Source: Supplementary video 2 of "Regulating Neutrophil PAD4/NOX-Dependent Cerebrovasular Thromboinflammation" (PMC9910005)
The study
The authors use a light/dye injury model to provoke clotting in small brain vessels of living, anaesthetised mice (control C57BL/6 and sickle cell transgenic), seen through an open craniotomy, and test what two neutrophil enzymes, PAD4 and NADPH oxidase (NOX), contribute to it.

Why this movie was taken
It is an example recording from a cerebral venule of a control mouse; the legend names no drug treatment. FITC-dextran (150,000 MW) was injected into the blood and circulated for 10 min. About 100 µm of vessel length is then exposed to xenon epi-illumination through a fluorescein filter, which both excites the dye and causes the injury. Greyscale intravital fluorescence, single panel; bright signal is FITC-dextran. The overlay shows an elapsed timer (00:00:00 to about 00:15:04) and a clock (14:02:19 to 14:17:24, 24 October 2018). Many frames are duplicates. No scale bar; the small white triangle at lower left is unexplained.

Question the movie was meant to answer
What happens inside the illuminated venule segment and to its blood flow during continued light exposure, when, and where?

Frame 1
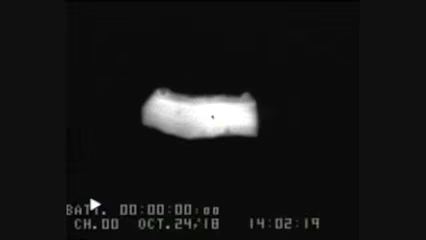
A cerebral venule collects blood from the capillaries and drains it from the cortex. Its endothelium normally keeps platelets and leukocytes quiescent by releasing nitric oxide and prostacyclin, while tight junctions hold large molecules in the blood. FITC-dextran therefore labels the plasma; blood cells exclude it, so a growing clot should appear as a dark region displacing bright plasma. Here the dye is also the weapon: in related light/dye models, excited fluorochrome generates reactive oxygen species that injure the endothelium, and platelets then adhere and aggregate. The study asks how far neutrophil PAD4, which promotes extracellular trap formation, and NOX, which makes oxidants, add to that clotting. This control venule shows the response without sickle disease.

At time zero the venule is open, with labelled plasma filling it almost wall to wall and no large filling defect. Faint lengthwise streaks fit cells carried along the stream, but one still cannot establish flow or its direction. The dimmer strip along one wall may be a thinner plasma layer at the vessel's curved edge, and the two small bulges there could be joining branches. A notch at the opposite wall could be a cell or small aggregate, or a fold of the wall. The tiny black spot in the lumen is a camera mark, since other recordings from this setup carry it at the same place. The blunt ends mark the limits of illumination, not of the vessel.

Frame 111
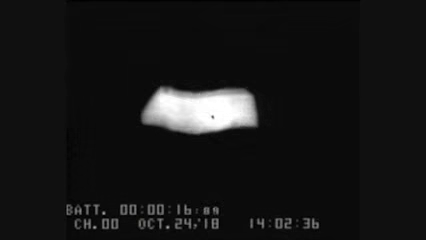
The venule is still open 17 seconds into the light exposure: labelled plasma fills the lumen from wall to wall and no dark mass has built up. Oxidant injury of the endothelium has presumably begun, but any platelet adhesion is still too small or brief to displace visible plasma. The small dark indentations along one wall keep their sites from the start to about 10 seconds, then fade by about 14 seconds. Holding one site fits adherent leukocytes, small platelet clusters or wall irregularities better than cells passing by, and their fading coincides with a shift of the tissue, so they need not have left.

The whole vessel outline shifts and bends differently after about 10 seconds, and the side bulges soften. This suggests that the tissue, stage or focus moved, so it should not be read as constriction. Lengthwise streaks persist and vary, consistent with continuing flow, though its speed and direction remain unresolved.

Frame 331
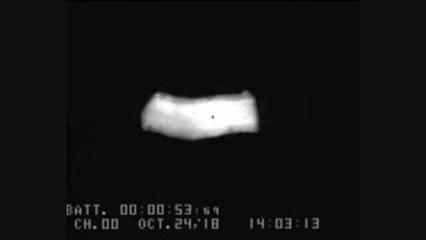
The venule remains open at 54 seconds, but blood cells or small aggregates are now probably lingering at its wall. At about 42 seconds, soft dark patches interrupt the labelled plasma. One, on the dimmer half, keeps nearly the same position at 45 and 48 seconds, whereas a freely carried cell should leave this short segment much sooner; another, nearer the opposite end, is gone by 47 seconds. At roughly 5–7 µm, judged from the 100 µm illuminated length, they fit leukocytes or small platelet clusters adhering or rolling on the wall nearest or farthest from the viewer. Without cell labels, these cannot be separated.

From about 52 to 54 seconds the lingering patch cannot be seen, but the whole vessel softens at the same moment, so loss of focus explains this at least as well as detachment. Sustained clot growth is not yet shown. Small notches at the side walls recur, possibly marking favoured adhesion sites or just wall irregularities. Lengthwise streaks remain consistent with flow.

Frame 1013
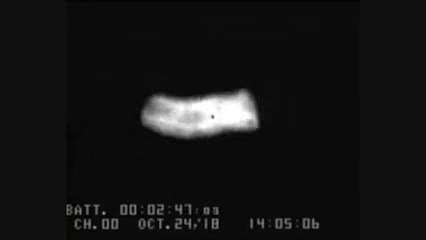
Platelet-rich aggregates are probably now building on the injured endothelium, the first sustained sign of clotting. The lingering patch is visible again at 0:58 and stays within several micrometres of its site until about 1:58, so an adherent cell or small cluster probably marks the first deposit. Mottling around it becomes several darker patches by 1:42, and once the blur at 2:08 clears, a grey patch roughly 25 µm long covers the same place. A second, about 20 µm long, has formed near mid-segment by 2:47. Both are too large for a single leukocyte.

The patches are grey rather than black, and bright plasma still runs beside them, so the masses probably fill only part of the vessel's depth and leave it open. The patterned area creeps toward the segment's dimmer end at roughly 0.3 µm per second while the wall's bend stays nearly still. That is far too slow for open venular flow; it fits loose aggregates dragged along the wall, probably downstream. A smaller dim area persists near the opposite end from about 1:40, but the edge of illumination could contribute. Known light/dye injury makes platelets the likely bulk; neutrophil involvement cannot be seen here.

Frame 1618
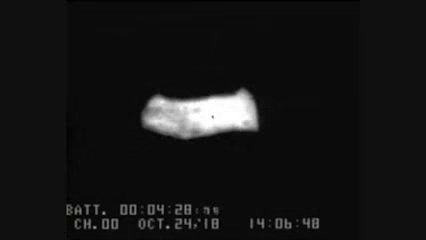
Platelet-rich aggregates are probably being dragged along the vessel and breaking up, instead of merging into a continuous layer. The mid-segment mass grows to about 25 µm long by 3:03 and stretches lengthwise by 3:20, sliding toward the dimmer end at about 0.2–0.3 µm per second. The patch already near that end becomes a compact dark area about 15 µm long by 3:30 and is gone by 4:06. Along one side wall, a small dark clump travels the same way at about 0.6 µm per second between 3:20 and 4:10. The wall's bend stays put meanwhile, so tissue drift does not explain this. The dimmer end is therefore probably downstream.

By 3:37 the larger mass has lost its outline, and by about 4:00 plasma in that half has regained most of the signal it had lost at 3:05. Some of the mass has probably shed or flattened. At 4:28, after several soft views, the half is mottled and moderately dimmer; the abrupt edge near mid-segment is strongest in the blurred views, and compression may sharpen it. The venule is not occluded: plasma signal remains throughout, and the upstream half is bright. A small aggregate probably persists near the upstream end.

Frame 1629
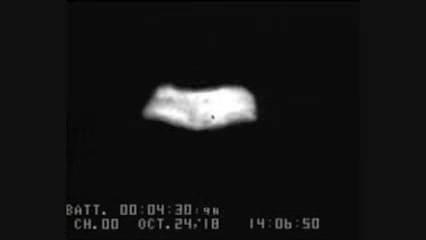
Nothing shows the clot growing or clearing in these three seconds, but the movement supports deposits held at the venule wall. The tissue slides by roughly 10 µm along the vessel and a similar distance sideways, while the illuminated window keeps its ends. The patches in the affected half, the small one near mid-segment and the dim area by the wall's bend all travel with the vessel, as aggregates held on injured endothelium should over so short a time. The tiny black spot does not move, as expected of a camera mark.

The affected half also brightens, especially in a lengthwise band near one wall, so plasma still occupies much of it. That is fast for a clot to clear, making focus or depth likely contributors; separate, partial deposits fit this picture. A new dim strip at the opposite end could be an aggregate or the vessel's curved edge. The light also now reaches a slightly different stretch of wall.

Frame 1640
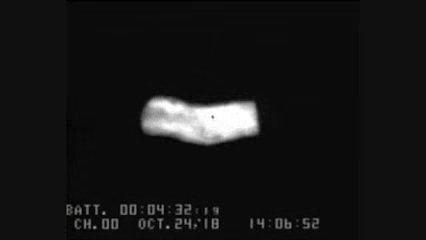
The deposits now look more clearly like partial masses fixed to the venule, with labelled plasma remaining around them. The venule slides roughly 13 µm sideways and less along its length in just over a second, and the grey area near mid-segment and the dim region at the wall's bend move with it. In the affected half, a lengthwise dim band about 40 µm long lies between two bright plasma bands. This fits an elongated aggregate on the wall nearest or farthest from the viewer, leaving plasma along both sides; focus may have sharpened it, so it need not be new growth.

The dim strip near the opposite end also travels with the vessel, but an aggregate and a thinner plasma edge remain possible. The small patch is no longer distinct, though its expected position falls under the fixed camera mark, so detachment cannot be claimed. The lumen is still open to plasma, but flow cannot be judged.

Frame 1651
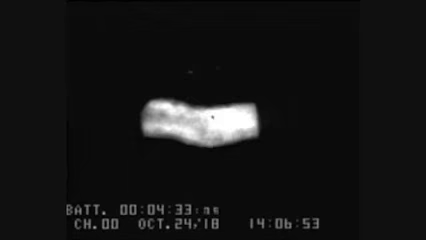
The partial deposits stay attached to the injured venule, and no growth or shedding can be established in less than a second. The vessel settles sideways by only about 2 µm, with perhaps a similar lengthwise slip. The lengthwise dim band, the grey area near mid-segment and the patch at the wall's bend keep their arrangement relative to the wall. Freely flowing blood cells would probably have rearranged or left in that time, so these still fit anchored aggregates, with labelled plasma on either side of the band.

The grey area reaches slightly farther toward the brighter half, and the strip along the wall near the opposite end looks broader and mottled. That unevenness makes a deposit there somewhat more plausible than a simple thin plasma edge. Changes this fast and small more likely reflect a different depth or compression than new platelet accumulation. The lumen remains open to plasma, and flow still cannot be judged.

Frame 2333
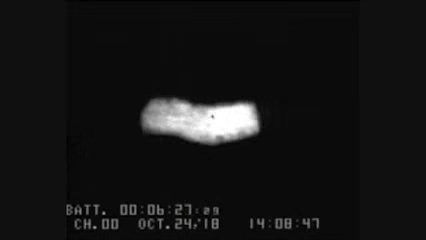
The venule stays open through 6:27, and blood cells or platelet clusters now probably line one side wall of its upstream, brighter half. The uneven strip there persists in every view from 4:52 and by 6:27 resolves into a row of darker clumps, each roughly 5–8 µm across, along about 30 µm of wall. They are not fixed: individual clumps can be followed past the wall's bend toward the dimmer end at about 0.4–0.6 µm per second, while the bend itself holds still. A plain thin plasma edge could not do that. They could be slowly crawling leukocytes, which favour venules, or small platelet aggregates dragged along the wall; without cell labels these cannot be separated.

The other half loosens. Its long dim band breaks up by 4:52, the plasma brightens by 5:12, and dark and bright features there drift the same way at a few tenths of a micrometre per second. The band was therefore at most loosely held, not firmly anchored. The shared direction strengthens the reading that the dimmer end is downstream. Faster plasma between the deposits cannot be resolved, though fine lengthwise streaks at 6:27 fit continuing flow. Nothing shows occlusion.

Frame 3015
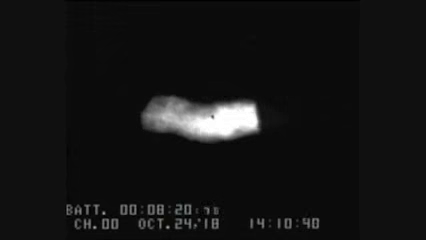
Platelet-rich deposits are probably thickening along the wall on the inner side of the venule's bend, narrowing the plasma stream there. From 7:05 labelled plasma fades beside the bend, and by 8:20 a grey zone covers much of that side, leaving the brighter plasma along the middle and opposite side. The loss outlasts the softer views at 7:23 and 7:44, so focus alone explains it poorly. This zone stays beside the bend while other features creep past toward the downstream end at about half a micrometre per second, so it is the best candidate so far for a deposit that holds its place.

On the opposite wall, the clumps blur into an uneven grey rim that keeps changing outline. A dark clump there about mid-segment juts into the lumen from 7:53 to 8:03 and is gone by 8:08, which fits a loose aggregate detaching or a focus change. The bright plasma zone also shortens, from about 75 to 58 µm of the segment, while the upstream end stays at full brightness. Slower transit with dye bleaching on the way could add to that, but a failing lamp could not. The venule remains open to plasma, although glare in the brighter half could hide thin deposits.

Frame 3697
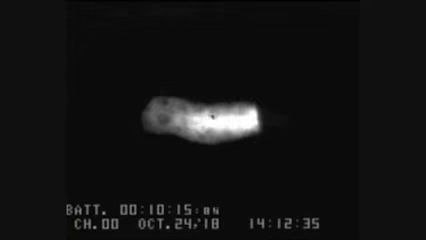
Blood in the downstream half is probably now moving very slowly, because whole dark and bright regions can be followed along it. At about 8:53 a dark region lies at the downstream edge of the bright plasma, near mid-segment. Over the next 40 seconds it sweeps about 35 µm to the downstream end, in the core as well as along the wall, at 0.8–0.9 µm per second. Bright plasma follows behind it as a tongue by 9:19–9:29. The wall's bend shifts only a little meanwhile. A loose aggregate carried by sluggish blood, or a slug of dye-poor blood, would fit; in a freely flowing venule either should cross in a fraction of a second.

Platelet-rich material probably also lines the brighter half, where plasma shining almost wall to wall at 8:20 shrinks to a core about 20 µm wide by 10:15. Grey margins flank it while the outer walls stay put, so the vessel is not constricting.

The downstream half then dims across its width by 9:55. At 10:15 it contains a rounded mass of about 10 µm, with a smaller one by the wall; they fit small aggregates or clustered leukocytes. Bleaching of slowly replaced dye probably contributes to the wider dimming, but not easily to discrete masses.

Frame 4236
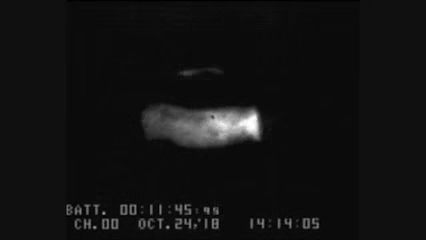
A slug of material that excludes labelled plasma passes through the downstream end of the venule without closing it for good. The two rounded masses merge into a broader dark region by 10:20, and plasma signal over that end falls to less than half of its 10:15 level, the deepest loss so far. By 10:26 most of it has returned, so this was a passing or breaking aggregate, or cell-rich blood, and not a lasting plug. At 10:46 an oblique dark band crosses much of the lumen near mid-segment, but it is not seen seconds before or after. A sharp boundary returns nearby at 11:28. By 11:45 the brightest plasma occupies only the last third or so at the upstream end, with patchy grey beyond.

Features in the dimmer half drift downstream at close to 1 µm per second around 10:30–11:15. Such slow transit under continuous light should bleach the dye on the way, so bleaching and plasma displacement probably both make the downstream half dim.

A thin, broken bright line also appears about 25–30 µm outside the venule from about 10:30. It comes and goes at the same place, fitting a neighbouring dye-filled capillary coming into focus better than leaking dextran.

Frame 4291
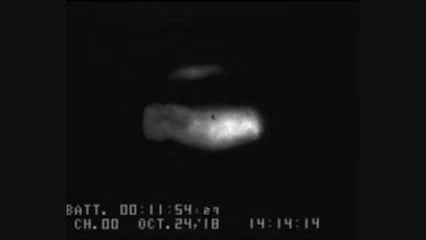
A small aggregate or clustered leukocytes probably lingered in the venule for several seconds, then detached or left focus. A dark patch of roughly 8–10 µm sits near mid-segment at 11:46 and remains distinct through 11:51, beside the edge of the brightest plasma, whereas a freely carried cell should have left sooner. By 11:54 bright plasma fills that place and the bright zone has grown from about 40% to 60% of the segment, while the other end is dimmer and more uniform. So rapid a rearrangement does not fit one solid, enlarging clot. A shifting boundary between dye-rich and dye-poor blood could produce it, but the vessel also moves and blurs at 11:53. Neither growth nor occlusion is shown, and flow cannot be measured.

The neighbouring line sharpens at 11:47 into a channel about 5 µm wide with a slightly forked end, then softens, vanishes and returns dimly. Its stable course and narrow width strengthen the capillary reading; leaked dextran should spread into the tissue.

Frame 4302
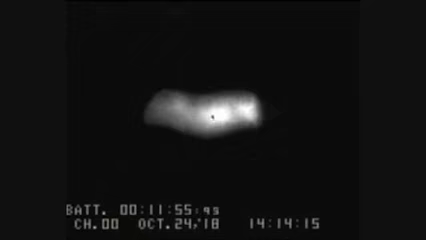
The venule remains open to labelled plasma, and no growth or shedding of a clot can be established in these 1.6 seconds. The tissue shifts roughly 10 µm sideways, toward the neighbouring capillary, and the venule softens while keeping a similar width, so neither constriction nor dilation is shown.

The dimmer half brightens, and its mottling and abrupt mid-segment edge give way to a gradual transition. A solid clot filling that half could not plausibly clear so fast. Fresh dye-rich plasma may have entered, but the movement and softer focus probably account for much of the change. That weakens my suggestion that the edge marked a moving boundary between two bloodstreams. Thin wall deposits could be hidden by the blur, and the grey margin near the brighter end may be either a deposit or the vessel's curved edge.

The capillary disappears as the tissue moves, so its loss fits leaving focus or the illuminated area and does not show that it stopped carrying blood. Venular flow cannot be judged.

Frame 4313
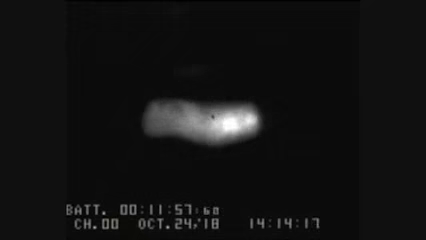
The venule stays open to labelled plasma, and its uneven filling now looks more tied to the vessel than to a passing boundary between bloodstreams. The tissue swings back roughly 7 µm sideways, with a similar slip along its length. The brightest plasma core moves with the wall's bend, as does the grey margin opposite it, so a fixed hot spot in the illumination is unlikely to cause the pattern. The core probably marks the deepest or least obstructed plasma, with thin deposits or the vessel's curved edge dimming its margin.

The core shrinks from about 30 to 12 µm long, and grey mottling returns in the dimmer half, including a soft patch of roughly 15 µm near one wall. A faint dim area was already there, so refocusing fits better than new platelet accumulation.

The neighbouring capillary faintly reappears, supporting its loss as a movement or focus effect. Width is similar, and flow still cannot be judged.

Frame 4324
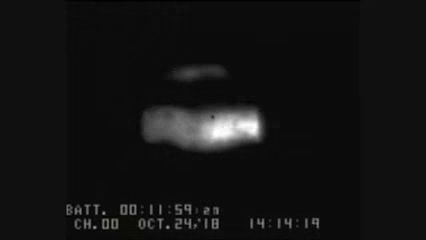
The venule still holds labelled plasma along the whole illuminated stretch, and this 1.6-second change is mostly tissue movement rather than clot growth or clearing. The vessel slides about 5 µm sideways, away from the neighbouring capillary, and perhaps 7–10 µm lengthwise toward its dimmer end. The bright core and the grey gap beside it travel with the bend, which supports a pattern set by vessel depth or thin deposits. Bright plasma now reaches the illuminated limit, partly because the slip brings new vessel into the light there. A grey wedge beside one wall at that end could be a deposit or the curved vessel edge. The other half remains dim but more even.

The capillary reappears over about 50 µm, confirming that its loss did not mean it had emptied. It looks broader than when sharp, but such a quick return fits light and focus better than leakage or dilation. Flow in either vessel remains unresolved.

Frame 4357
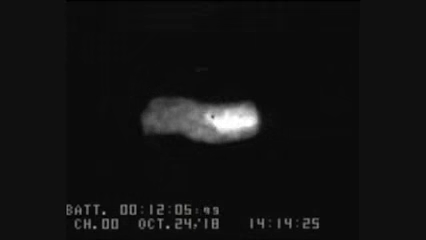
Material inside the venule is probably still rearranging, so the dimmer half is not filled by a fixed, solid clot. From 12:00 to 12:04 the neighbouring capillary stays sharp and almost still, yet the edge of the bright plasma near mid-segment changes from steep at 12:02 to oblique at 12:04, with a grey wedge along one side. Movement or refocusing explains this poorly. I therefore dismissed a shifting boundary between dye-rich and dye-poor blood too readily; loose platelet aggregates changing shape under flow would also fit. Part of the edge reaches a few micrometres farther toward the dimmer end, the same way earlier features crept, so sluggish downstream movement probably continues, though four seconds is too short to measure it.

By 12:06 the bright zone has shrunk from about half to 40–45% of the segment, though the tissue has also slid about 6 µm sideways, so that last step is less certain. Mottled plasma still fills the rest, so occlusion is not shown. The capillary almost disappears while the venule remains fairly sharp, which suggests that it left the illuminated area rather than emptied.

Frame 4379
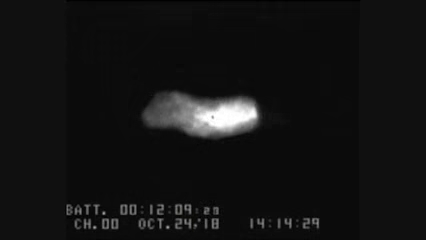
Dye-rich plasma probably reaches farther into the dimmer half, which again argues against a fixed, solid clot there. The tissue slides about 4 µm toward the neighbouring capillary's side by 12:07, then almost stops. The venule's outline barely changes over the next 1.6 seconds, yet the bright plasma's edge advances roughly 10 µm toward the dimmer end. The far end of the dimmer half stays grey or darkens slightly, so a general rise in brightness is unlikely. Dye-rich blood gaining ground, or a loose aggregate shifting aside, would fit, though a small change in depth remains possible. The advance is in the direction of the earlier creep and so fits fresh plasma entering from the brighter end, but it is faster than that creep and has also reversed before, so it is not a measure of flow speed.

A faint dark speck near mid-segment, only a few micrometres across, lasts at least 1.6 seconds and could be a slow or adherent cell. The grey rim opposite the capillary persists, as a thin deposit or the vessel's curved edge. Plasma still fills the whole segment, so occlusion is not shown.

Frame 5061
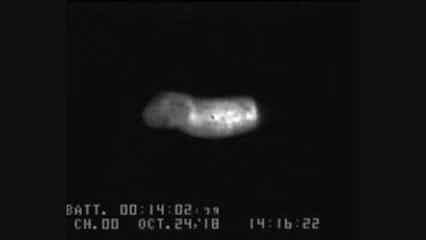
Blood in the venule is probably slowing further, with dye-rich plasma entering from the brighter end in irregular pulses. The bright zone does not simply shrink: it covers about 45 µm at 12:38, only about 20 µm from 12:53 to 13:03, over 40 µm at 13:08, and swings between almost nothing and about 35 µm from 13:28 to 14:02. Between 12:54 and 13:19 a dim gap separates an older bright patch from a newly filled end, and the gap travels downstream at roughly 0.9 µm per second. This places the inflow at the brighter end and shows that blood still moves, though far below normal venular speed. Stretches between pulses dim, as expected when slowly replaced dye bleaches, but focus changes add to the swings.

The brighter half is granular instead of streaked by 14:02, which fits blood cells or small aggregates moving slowly enough to be resolved. At 14:02 a rounded grey area, roughly 20 µm across, shows a curved, sharp edge against brighter plasma about 40% along the segment. It was not there in the fairly sharp view 2 seconds earlier, so it cannot yet be called a consolidated clot face. The outer walls broadly keep their width, and plasma signal remains throughout, so occlusion is not shown.

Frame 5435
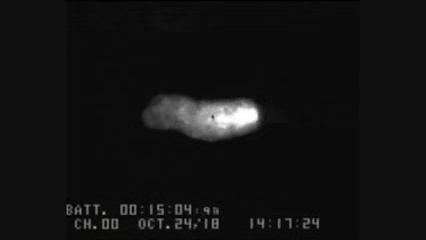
The venule is close to stasis when the recording ends, but labelled plasma has not been excluded from it. The curved edge at 14:02 is gone two seconds later, so it was not a clot face. Bright plasma still refills the upstream part at 14:16, then dims across the segment until about 14:46, as expected of sluggish blood bleaching in place. Fine granules now change much less from second to second than at 11–12 minutes, and the pattern in the dimmer half creeps downstream at only about 0.2–0.4 µm per second. At 14:49 a bright core reappears over nearly 30 µm at the upstream end, then lengthens by only a few micrometres by 15:04. Bleaching cannot reverse itself, so some fresh plasma probably entered, although the view sharpens at the same moment.

The downstream half stays grey and mottled, which fits platelet-rich deposits, trapped bleached blood, or both. Small dark patches along the bright core's margin could be adherent cells or aggregates. The authors' legend describes complete cessation of flow, and control venules in the same laboratory's model stop at about 15 minutes (PMC7697101), so the recording probably ends at that end point. The frames show severe slowing; they do not prove a full stop, and the roles of PAD4 and NOX cannot be read from them.

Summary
Cerebral venules drain the cortex, and their healthy endothelium keeps platelets and leukocytes quiescent. In light/dye models, excited FITC-dextran generates oxidants that injure the endothelium, so platelets adhere and displace labelled plasma. Here the venule starts open and bright (0:00). A small dark patch appears at about 0:42 and holds its site; from 2:13 a larger grey patch, probably the first platelet-rich deposit, covers that place, and a second forms near mid-segment by 2:47. From about 2 minutes these masses creep toward one end at 0.2–0.6 µm per second, break up, and are followed by clumps along a side wall (4:52–6:27). From 7:05 a deposit probably holds at the bend, and the bright plasma zone begins to shorten. From 8:53 dark and bright regions cross the dimmer half at 0.8–0.9 µm per second, and at 10:20–10:24 a slug of material darkens its end. After 12:38 bright plasma enters the other end in weakening pulses. By 15:04 blood is close to stasis. Bleaching, focus and tissue movement contribute to the dimming.

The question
The movie answers partly. Plasma-excluding material, probably platelet aggregates, first appears in the downstream half, as a lingering patch from 0:42 and broad masses from about 2:13. The authors' group takes visible aggregates as onset (PMC7697101). That half stays dim at the end, while the outer walls broadly keep their width.

Flow runs from the brighter toward the dimmer end: deposits, plasma boundaries and late pulses nearly all move that way while the wall's bend stays still. Its early speed cannot be resolved. Slow passage of whole dark and bright regions from about 8:53, and a nearly frozen texture after about 14:20, show severe slowing. The legend states complete cessation, and control venules in this model stop at about 15 minutes (PMC7697101), matching the end of the recording. Slight creep and a bright upstream end remain, so a full stop is not proved by the frames. PAD4 and NOX effects cannot be judged.

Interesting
1. The upstream end stays or returns bright while the downstream half falls to about 40% of its starting signal. Slow blood probably bleaches as it crosses the light, on top of displacement by deposits; the sickle-mouse venule also ends bright at one end only. I am confident of the asymmetry, moderately of its cause. Labelled red cells would measure flow, and platelet labelling would locate deposits.

2. No spreading dextran halo develops beside the venule, and a neighbouring channel stays narrow when sharp (about 11:47–12:04). The barrier may still retain 150 kDa dextran during clotting. My confidence is low to moderate, because restricted light could hide leakage. Brief wide-field images with smaller tracers would test it.

3. Early masses slide downstream and break up instead of growing in place (2:13–6:27). Platelets may be weakly anchored, perhaps because fibrin is sparse, and flow may fail only as material accumulates downstream of the lit stretch. My confidence is high for the movement, low for the mechanism. Platelet and fibrin labels with imaging farther downstream could test it.

